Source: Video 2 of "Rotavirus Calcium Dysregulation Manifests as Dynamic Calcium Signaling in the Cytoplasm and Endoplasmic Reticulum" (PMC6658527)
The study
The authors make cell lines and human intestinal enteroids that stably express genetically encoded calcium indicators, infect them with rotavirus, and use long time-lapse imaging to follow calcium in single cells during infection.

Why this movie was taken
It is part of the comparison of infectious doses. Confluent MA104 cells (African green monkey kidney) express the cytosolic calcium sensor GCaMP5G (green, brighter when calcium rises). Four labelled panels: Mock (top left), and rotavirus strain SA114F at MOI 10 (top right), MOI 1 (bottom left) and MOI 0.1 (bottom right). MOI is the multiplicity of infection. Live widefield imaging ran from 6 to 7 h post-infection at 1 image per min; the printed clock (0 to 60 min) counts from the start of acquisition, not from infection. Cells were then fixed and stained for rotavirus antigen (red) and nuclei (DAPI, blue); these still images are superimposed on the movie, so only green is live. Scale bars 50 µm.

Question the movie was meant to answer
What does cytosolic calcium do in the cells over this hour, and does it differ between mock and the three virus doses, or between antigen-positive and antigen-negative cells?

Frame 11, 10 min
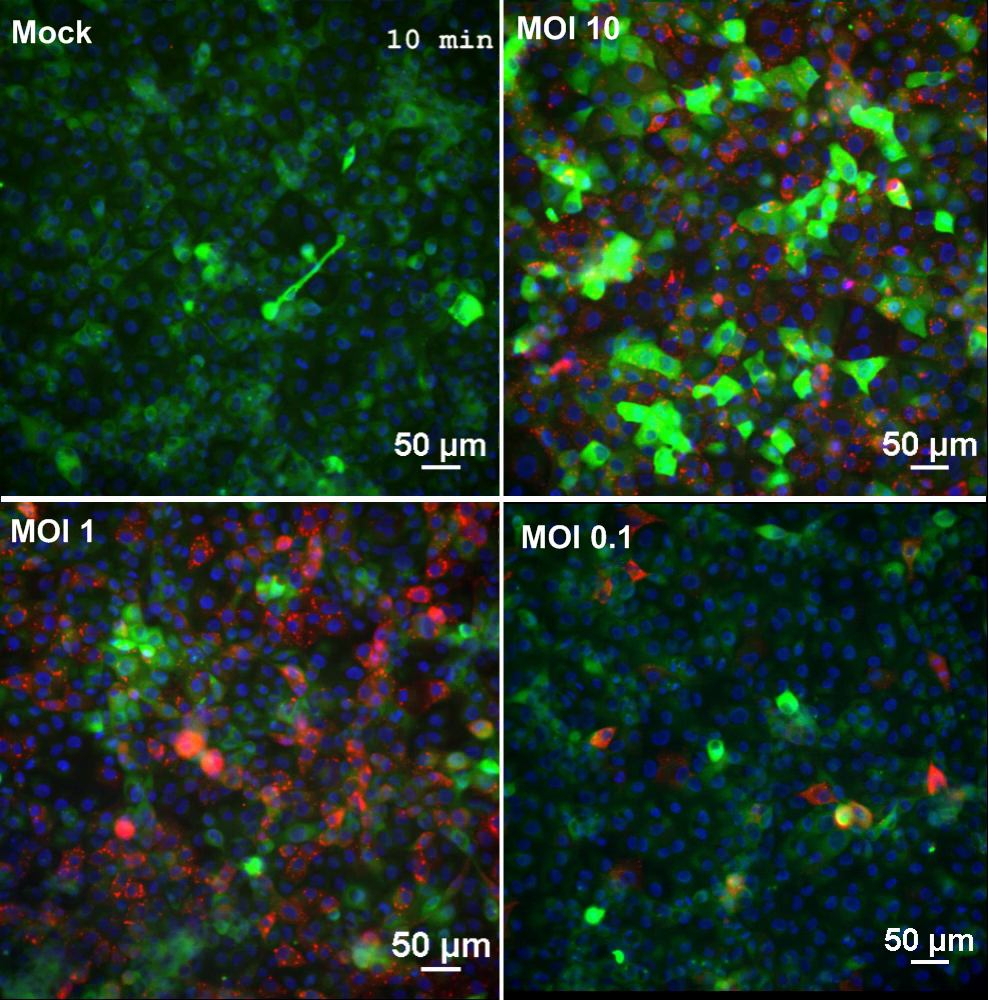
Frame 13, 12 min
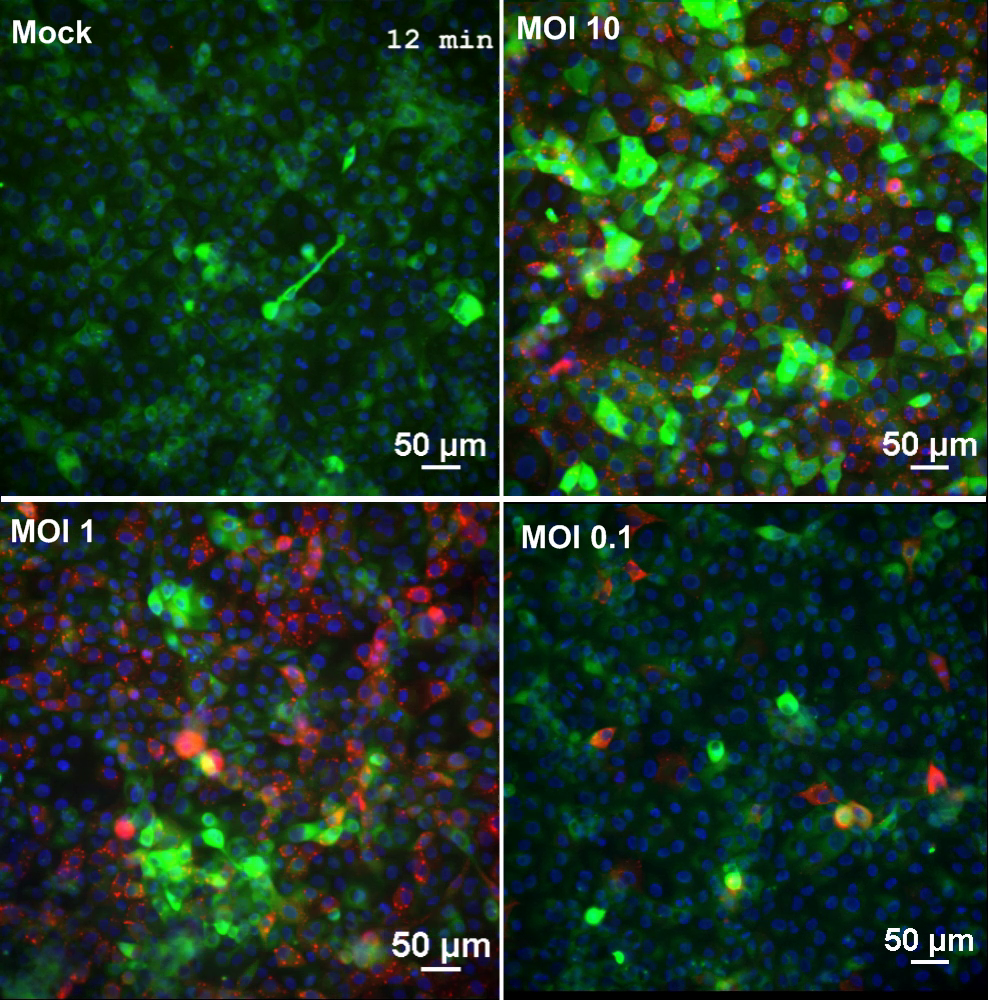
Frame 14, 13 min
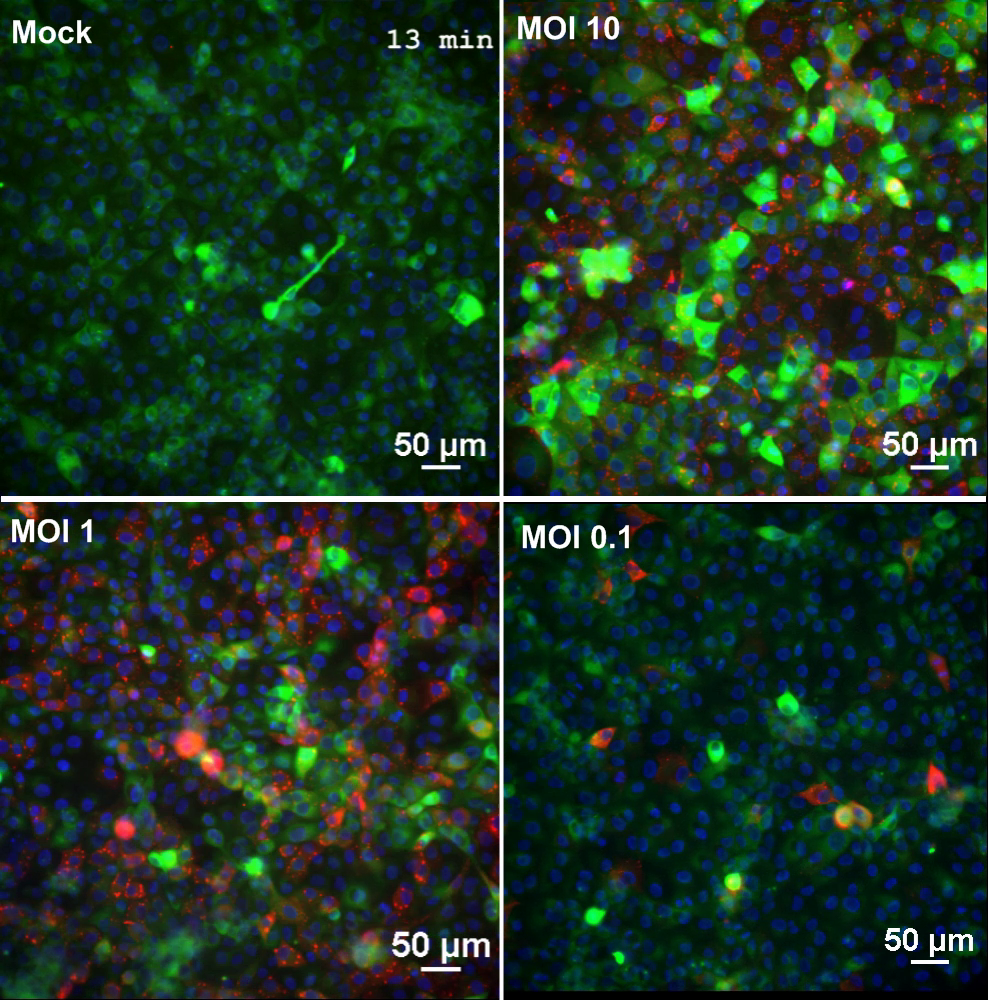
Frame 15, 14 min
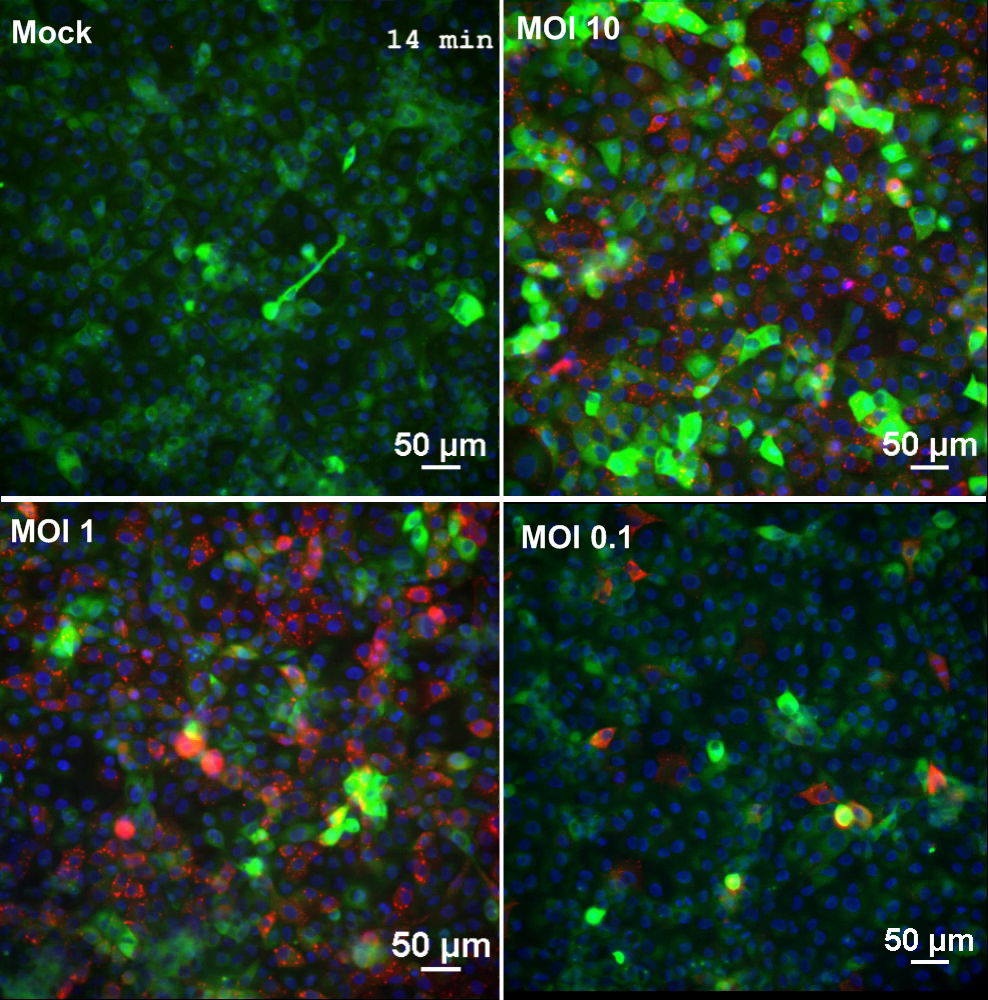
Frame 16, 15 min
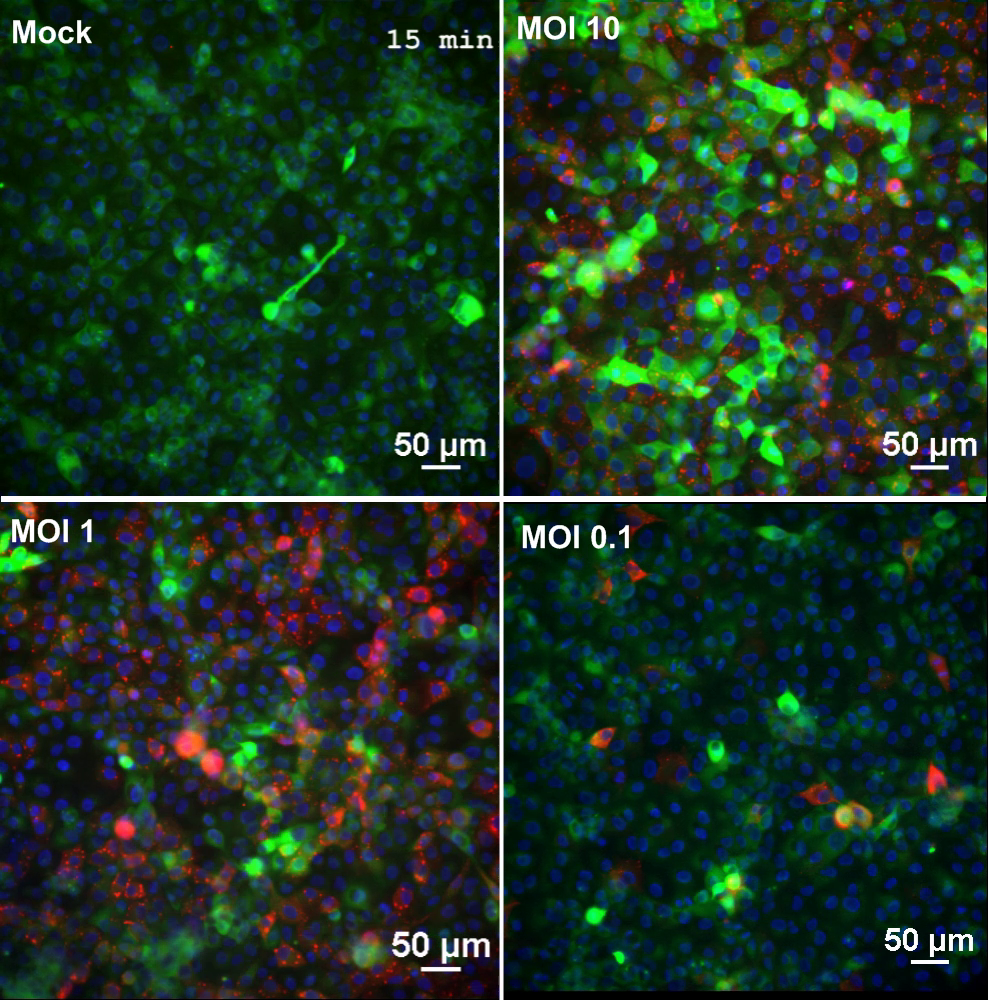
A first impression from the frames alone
A calcium wave spreads from one infected cell into about 80 mostly antigen-negative cells. The frames show one antigen-positive cell rising at 12 min, a few touching cells at 15, then nearly 80 cells out to about 200 µm at 16 (counts from the notes). The area shrinks at 17 and later clears. The background asks about calcium in antigen-positive versus antigen-negative cells and does not predict that uninfected cells fire in a group centred on an infected one. Most cells escape infection at this dose, so it is unlikely that all responders are in early infection. A diffusible messenger is the inference. Other work identifies ADP acting on P2Y1, but the movie does not show the messenger.

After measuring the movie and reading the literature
One infected cell sets off over 100 neighbours
In a lightly infected cell sheet, one burst of calcium centred on a rotavirus-positive cell reached 135 cells, 118 of them with little or no virus stain, within about a minute; the same laboratory later traced such waves to released ADP.

Two tests that the mechanism needs cannot be run here: blocking the messenger, and imaging fast enough to see the order in which cells fire. What follows is what one field shows.

At low virus dose most cells escape infection. The antigen-positive cell in the lower centre brightens at 12 min with about six neighbours, which drop back a minute later. At 15 min a small burst appears within 75 µm, and at 16 min 135 of 505 cells are above threshold, 118 of them with little or no antigen signal. The reader's count of nearly 80 was low. Nearly all cells within 75 µm respond, about half at 175-200 µm and almost none beyond 275 µm. Cells farther away stay flat, which rules out a lamp flash or focus jump. Within reach, antigen-positive and antigen-negative cells respond equally often: 12 of 17 and 96 of 137.

Is the centre on an infected cell chance? The three places that fire seven or eight times in the hour all lie within 10 µm of strongly stained cells, which would happen by chance about once in 700 trials even allowing 30 µm. But five places that fire once or twice lie 59-103 µm away, and six of nine stained clusters never fire. So the claim covers three foci, not infected cells in general. Mock shows no multi-cell burst with the same detector. The reporter-virus movie repeats the contrast with mock, 877 against 0, as does Video 1, 785 against 6.

The diffusing messenger is inference: the round outline and skipped cells suit it, but gap junctions are not excluded. Antigen-negative is also not proof of uninfected: in the reporter movie about half the wave area later turns red, the panel average.

The source paper reports spikes per cell and dose, and I found no waves or bystander cells in the text searched or in Figures 3 and 5 and Supplementary Figure 1. Yet the phenomenon is established. A commentary I read describes the same laboratory's 2020 report of waves from infected into uninfected MA104 cells through ADP and P2Y1; the report itself was not open. Later papers add IP3 receptors and NSP4. This movie is an earlier, unremarked example.

One weak lead is that foci fire one minute after each other more often than expected, 10 pairs against 4.9, p=0.027 uncorrected. The cells midway stayed silent in four of five neighbouring pairs, which speaks against a travelling relay.

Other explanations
1. Early-infected responders below stain threshold (about 5% as main cause). For: in the Video 4 low-dose panel a median 47% of wave area turns red at some time, the panel average being 50%, so the responders' infection status stays open. Against: response is synchronous, centred, and unrelated to red level; published antigen and reporter tests.
2. Gap-junction spread (about 7% as main route). For: untested, 1 frame/min. Against: skipped cells; published apyrase, BPTU and P2RY1 knockout block.
3. Spontaneous monolayer waves (about 2%). For: 9 of 30 components away from red cells; 6 small components in Video 1 mock. Against: 0 in mock in Videos 2 and 4. The nine could also be wave fragments or cells infected below threshold; not tested.
4. Lysis or leak of the seed (about 5%). For: it stays bright several minutes. Against: it fires again at frame 20 and is down to 93 at frame 21.
5. Illumination or focus artefact (<1%): field flat beyond 300 µm.

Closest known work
Nearest opened: PMC7891116, a commentary on Chang-Graham 2020 Science (PMC7957961, attempted, not open). Same laboratory and MA104-GCaMP cells, waves from infected into uninfected neighbours, infection status checked by antigen and mRuby3, ADP-P2Y1 shown by apyrase, BPTU and knockout. What differs: this movie predates it and has no blockers. What is left as new: essentially nothing beyond one counted example.
PMC10790754 (opened): waves from infected to third and fifth neighbours, lost without IP3R.
PMC11740935 (opened): ADP pulses; NSP4 sets wave frequency.
PMC11854656 (search opening only): local secondary infection.

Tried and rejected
One slow wave from 12 to 16 min: neighbours fall back in frame 14. First enrichment test (73% against 15%, four clusters): it counted printed labels as red cells and split one focus in two; replaced by a check. Antigen-positive cells respond more: no. Reporter movie as proof that responders stay uninfected: it does not show this. Wave speed from Video 3: overlapping events in an infected sheet, so none given. Best-circle centre (360,254) is about 30 µm from the seed, but the field edge cuts the wave. Relay between foci: weak, see novel case.

